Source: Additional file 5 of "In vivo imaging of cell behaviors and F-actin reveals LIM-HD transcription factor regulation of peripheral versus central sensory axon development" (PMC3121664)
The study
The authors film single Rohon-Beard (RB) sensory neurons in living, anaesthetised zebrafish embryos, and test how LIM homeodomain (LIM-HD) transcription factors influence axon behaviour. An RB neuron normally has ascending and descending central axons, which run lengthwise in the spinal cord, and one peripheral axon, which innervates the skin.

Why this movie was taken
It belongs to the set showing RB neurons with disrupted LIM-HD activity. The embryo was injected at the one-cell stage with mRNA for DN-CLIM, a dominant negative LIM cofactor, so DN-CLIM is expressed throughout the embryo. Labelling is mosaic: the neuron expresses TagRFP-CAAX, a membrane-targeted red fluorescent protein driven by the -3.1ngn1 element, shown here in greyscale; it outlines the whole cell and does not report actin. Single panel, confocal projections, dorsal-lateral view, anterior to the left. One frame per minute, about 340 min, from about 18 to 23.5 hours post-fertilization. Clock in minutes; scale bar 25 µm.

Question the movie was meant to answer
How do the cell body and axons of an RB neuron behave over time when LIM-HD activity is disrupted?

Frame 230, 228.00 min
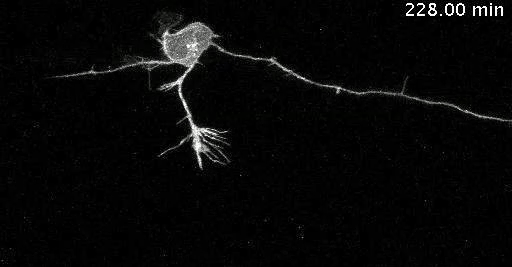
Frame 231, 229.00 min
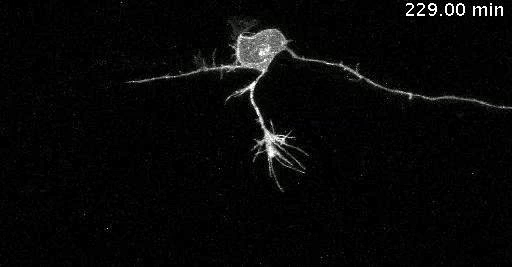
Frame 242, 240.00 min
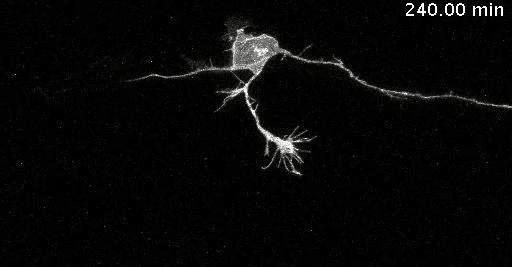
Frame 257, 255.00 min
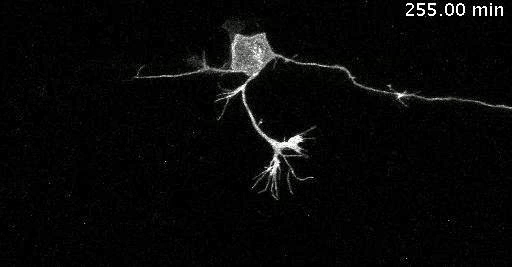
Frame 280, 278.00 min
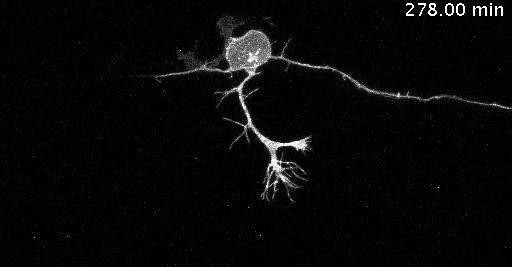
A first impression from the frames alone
Thin strands repeatedly bridge the peripheral-like process and the neuron's own ascending axon. Seen: a fine straight strand spans from the proximal node to the soma base or ascending axon around 222-240 min. A near-vertical strand lies there at about 308 min, and at 318-319 min a thicker process curls dorsally and seems to end at the ascending axon's kink. The notes treat the cluster only as a branch candidate, not as recurrent contact with a sister central axon. Inference: filopodia may adhere to the central axon, so the two compartments may not be fully segregated in adhesive behaviour. A tether could also hold the kink in place. Known: central axons fasciculate, so a peripheral process with partly central character could be attracted to them; that would be a notable form of LIM-HD disruption. Projection overlap is a serious alternative.

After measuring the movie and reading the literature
Thin filaments briefly link a neuron's own axons
In one fish sensory neuron, short-lived filaments from the skin-directed and spinal axons met or crossed in the flat image about seven times; two of four untreated neurons showed comparable crossings, and real touch could not be tested.

What could not be tested comes first. The movie is a projection of one DN-CLIM neuron, so real contact is shown in none of seven bouts, and no matched control rate, lifetime comparison or directional test was made.

The strands themselves are there. A hole-closing detector flags 33 of 128 frames from 214 to 341, with some near-contacts included. By eye there are seven bouts: 222-226, 231-234, 241-242, 248, 295-298, 306-311 and 317-322.

Following each strand changes the picture. Four of seven start from the ventral process, and two of those end at the soma base. Three of seven grow down from the ascending axon instead. At 233-234 the strand lines up with a segment above the axon, as one passing at another depth would. The best candidate for touch is 317-322: a process filopodium curves up, ends at the axon's kink without overshoot, then is free and shortens.

If DN-CLIM caused this, controls should lack it. Two of four wild-type neurons show comparable crossings. In S2 a peripheral branch reaches and crosses the descending axon at 128-134; in S1 a branch runs beside its own descending axon with cross-strands. Against my reading, S3 shows no bridge in 15 frames viewed, although with an actin label, and the S1 and S2 cases involve the descending axon and partly thicker branches. DN-CLIM S4 and S7 have no comparable process, so repetition under DN-CLIM is untested.

The tether test rests on one event. Kink height moved 0.86 px ventrally at bridge gain and 1.04 px dorsally at loss, both in the direction a tether predicts, and the mean then fell by 0.61 px. But normal steps have an SD of 0.64 px, the kink was no less ventral before the bridge (74.11 against 73.78 px), it recovered to 73.72 px without one, and it persists to the end. A slight pull is possible; holding the kink is not supported.

The source reports filopodia, lateral contacts between central axons of different neurons, and unchanged filopodia counts, but not this self-contact; Figures 1, 2, 5 and 6 mark none. The nearest opened study, on KLC4, finds that wild-type peripheral axons usually retract after touching self or other axons, while mutants fasciculate. What is left as new is a description in one neuron.

Verdict: bridging in projection is confirmed. Altered adhesion or tethering is not supported; ordinary filopodia crossing, perhaps touching, in a narrow wedge is the likeliest cause, and that cause is inferred.

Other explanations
(1) Projection overlap without touch. For: confocal projection; the 233-234 strand aligns with a segment beyond the axon. Against: 317-322 ends at the axon. Untested in depth. About 45% for most bouts; it is one form of the best explanation.

(2) LIM-HD disruption gives the process central-like adhesion. For: DN-CLIM alters peripheral outgrowth generally; S3 shows no bridge. Against: 2 of 4 wild-type neurons show crossings; bouts are brief; no fasciculation follows by the end. One DN-CLIM neuron and no rate comparison, so not excluded. About 6%.

(3) Tether holds the kink. For: kink height moved 0.86 px ventrally when the bridge formed and 1.04 px dorsally when it was lost, and the mean fell 0.61 px from bridge (73.78, SD 0.41) to 323-328 (73.17, SD 0.30). Against: the step SD is 0.64; the bridge mean is not ventral to the mean before it (74.11, SD 0.48); the height returns to 73.72 at 329-341 without a bridge; the kink persists. One event. A sub-micron pull is possible, holding the kink is not supported. About 4%.

(4) Strands from the dim neighbouring cell. For: dim protrusions beside the soma. May explain 231-234; not 315-325, which is continuous with the process. About 8%.

(5) Contact repulsion, touch then retraction at 322-325: one event, not distinguishable from ordinary retraction.

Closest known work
Nearest opened: PMC9596160 (KLC4, eLife 2022; passages). Same: live RB/sensory axons; in wild type, peripheral axons touching self or non-self axons usually retract or turn, while klc4 mutants self-fasciculate, read as a loss of compartment differences. Differs: peripheral axon shafts, not filopodia meeting the neuron's own central axon, and no DN-CLIM. Left as new: only the description of minute-scale crossings between peripheral process and own ascending axon in 1 neuron, contact unproven.

PMC3121664 (source; opened). Same: transient filopodia and lateral contacts. Differs: between central axons of different neurons.

PMC2959082 (self-avoidance review; not opened): general principle.

Sagasti 2005 and Liu & Halloran 2005: not opened, known through citation in PMC9596160.

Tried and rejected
- Unrestricted hole detector: false holes above the axon from the dim neighbouring cell. Replaced by a check.
- Kink trace by path: jitter and failures (324, 332-333). Not used.
- Kink registration, a check: the window missed the kink. Discarded; redone in a check. A check crashed.
- Wild-type bridge rate by detector: neighbouring axons close holes by themselves, so the comparison is by eye and has no rate.

